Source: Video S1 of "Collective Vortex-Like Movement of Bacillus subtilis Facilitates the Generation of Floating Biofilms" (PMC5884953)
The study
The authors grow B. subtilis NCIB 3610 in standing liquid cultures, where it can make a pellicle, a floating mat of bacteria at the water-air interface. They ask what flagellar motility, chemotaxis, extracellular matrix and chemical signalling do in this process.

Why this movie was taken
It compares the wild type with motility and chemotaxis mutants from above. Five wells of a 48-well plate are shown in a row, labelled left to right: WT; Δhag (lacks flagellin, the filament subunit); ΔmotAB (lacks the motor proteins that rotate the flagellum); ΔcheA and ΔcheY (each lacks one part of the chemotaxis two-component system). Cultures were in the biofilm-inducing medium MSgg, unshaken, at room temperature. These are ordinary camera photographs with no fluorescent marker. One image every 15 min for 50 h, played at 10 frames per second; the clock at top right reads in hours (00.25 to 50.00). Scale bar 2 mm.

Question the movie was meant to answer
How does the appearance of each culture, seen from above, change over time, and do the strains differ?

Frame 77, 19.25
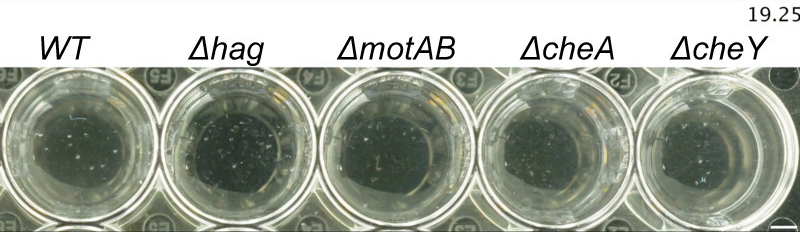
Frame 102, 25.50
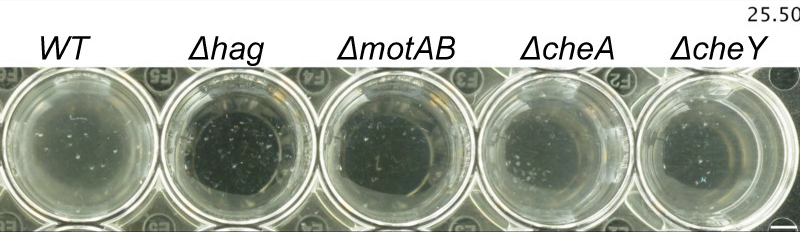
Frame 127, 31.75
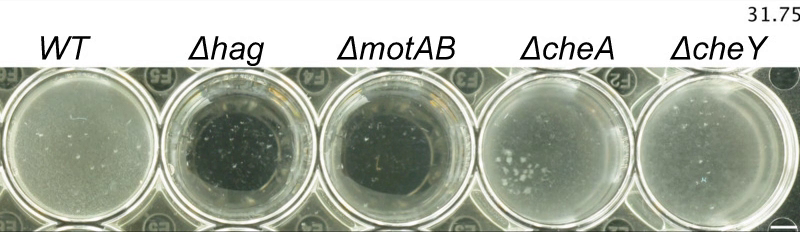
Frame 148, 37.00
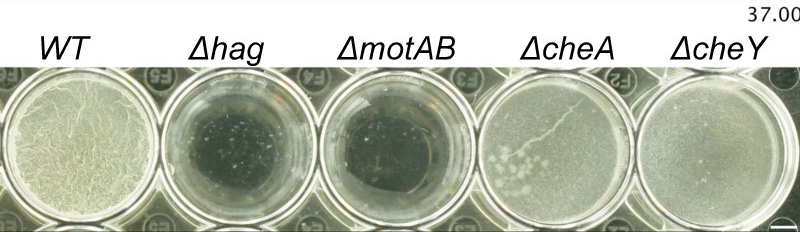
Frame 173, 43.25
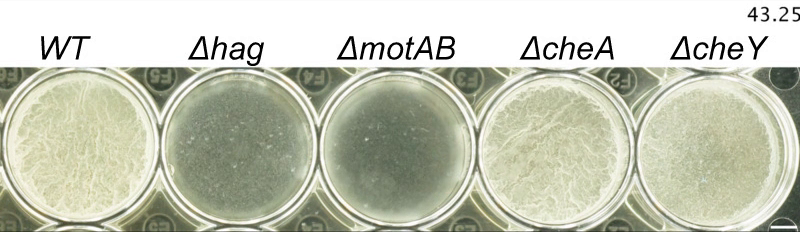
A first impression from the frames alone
Discrete pale clusters grow on one side of the ΔcheA culture long before the film forms. Seen: from about 20 h a group of separate pale spots becomes conspicuous in this well only. They enlarge in place for more than 12 h, move with the film when it folds, then blend into it. Inference: these may be clonal surface colonies founded by a few early arrivals, perhaps cells that switched to matrix production early or suppressor variants. That would mean an unsteered population colonises from discrete founders, not as an even layer. They hold position in still liquid, which suggests anchoring by a surface layer too thin to see. Debris or bubbles as nuclei remain possible.

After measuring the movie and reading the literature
Drifting surface clumps grow and join film
In the one filmed well of bacteria lacking the chemotaxis protein CheA, a tight group of tiny pale clumps appeared about 16 hours in, drifted and spread apart while the clumps grew, and by 34 hours was moving with the floating film.

Three things cannot be settled here. There is one ΔcheA well from above, the side-view movie cannot resolve the surface, and nothing identifies the origin or clonality of the clumps. What follows describes one well.

Bacillus subtilis without CheA swims but cannot steer, and its floating film is late. In this well, and in none of the other four at comparable contrast, pale clumps appear on one side long before the film. The detector recovers moderate planted spots in every well but can miss very faint ones. The clumps are first visible at about 16 h as separate dots in a group about 1 mm across, some four hours earlier than the first reader thought. Five of five long-tracked clumps widen from about 0.2 to 0.5 mm. A wider set agrees only from 27.5 h on (8 of 8 wider, one not steadily); earlier values are spoiled by neighbours.

They do not enlarge in place. The group wanders at 18-24 h, then moves about 1.2 mm toward the wall, and mean spacing rises from 0.87 to 1.46 mm between 21 and 34 h. Earlier spreading is visible but poorly tracked. Some of the late spreading is probably general expansion of the film, because film texture on the opposite side moves outward too.

By 34 h the clumps belong to the film. When its first fold appears, 10 of 10 clumps shift by 1-3 px, while 3 of 3 lid marks move less than 0.3 px. Film on the same side moves with the clumps, and film across the fold mostly the other way. This excludes lid droplets and the well bottom at that time, not at 16 h.

The most likely account, inferred, is ordinary: matrix-bound clumps reached or formed at the surface early and were absorbed by the film. Break-up of a single parent is less sure, since none was seen. Founder colonies and a carried-over inoculum clump remain possible; suppressor variants are less likely but untested.

The source paper shows macro-aggregates at 18-20 h in wild type and two flagellar mutants, though not in ΔcheA. The nearest paper, PMC6499031, describes floating clusters nucleating pellicles, and early liquid clusters in chemotaxis mutants. Only the top-view time course is new.

The clumps say nothing about CheA: ΔcheY lacks comparable ones, and the ΔcheA film was no earlier than ΔcheY's (33.25 and 32.25 h). Replicate wells with two marked, otherwise identical ΔcheA populations would test clonality.

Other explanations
1. Separate clonal surface colonies from a few founder cells (about 20%). For: discrete patches that grow; V. cholerae pellicles begin so; separate dots from the first visible frame. Against: all within about 1 mm on one side. Clonality untested.
2. Heritable matrix-overproducing variants (about 7%). For: sinR variants arise in pellicles of strains without functional flagella. Against: about 20 clumps in one group, visible by 16 h; a single early variant clone that broke up would still fit. No sequencing.
3. Inoculum clump, debris or bubbles as nuclei (about 10%, overlaps the best explanation). Would explain one well and one site; nothing bright is seen there before 15 h, but a sub-pixel seed would not be visible.
4. Lid droplets, well bottom or optics (about 3%). Against: 10 of 10 clumps move at the fold, 3 of 3 lid marks do not. An early phase below the surface, then rising, is not excluded.
5. Anchoring by a surface layer too thin to see: drift at 18-24 h counts against fixed anchoring. A thin film already expanding after 27 h is compatible with the later coherent motion.

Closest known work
Nearest: PMC6499031 (opened in part). Same: B. subtilis clusters float on the surface and nucleate the pellicle; motility and chemotaxis mutants, including 12 ΔcheA samples in the study, show early chains and clusters in the liquid. Differs: no top-view tracking of clumps growing, drifting and moving with a fold in the passages read. That time course, in one well, is all that is left as new.
PMC5884953 (source, opened): macro-aggregates at 18-20 h in WT, Δhag, ΔmotAB; not shown for ΔcheA or over time.
PMC8157956 (opened in part): V. cholerae founder microcolonies (10-50 µm) fill in to a pellicle and stay segregated; other species, much smaller.
PMC9005697 (opened in part): micro-aggregates at the surface; patchy Δeps pellicles.
PMC6192195 (opened in part): matrix-overproducing variants without functional flagella.
PMC9499035 (opened in part): isogenic mixed pellicles fairly homogeneous.
PMC11754971 (opened in part): surfactin; no cluster description found.

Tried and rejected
Side-view repeat: surface saturated. Whole-region peak counts and group radius: contaminated by wall reflections and lid marks. First per-well blob counts: confounded by optical edges, replaced by a central disc with planted controls. Patch correlation across the fold: ambiguous. Whole-pixel fold shifts with one lid mark, which itself read 1 px: replaced by subpixel matching with film, lid and plate controls; this removed my earlier claim that clumps jump 'toward the fold'. Break-up of a parent aggregate: looked for, not seen. Two lid marks lost under passing clumps.

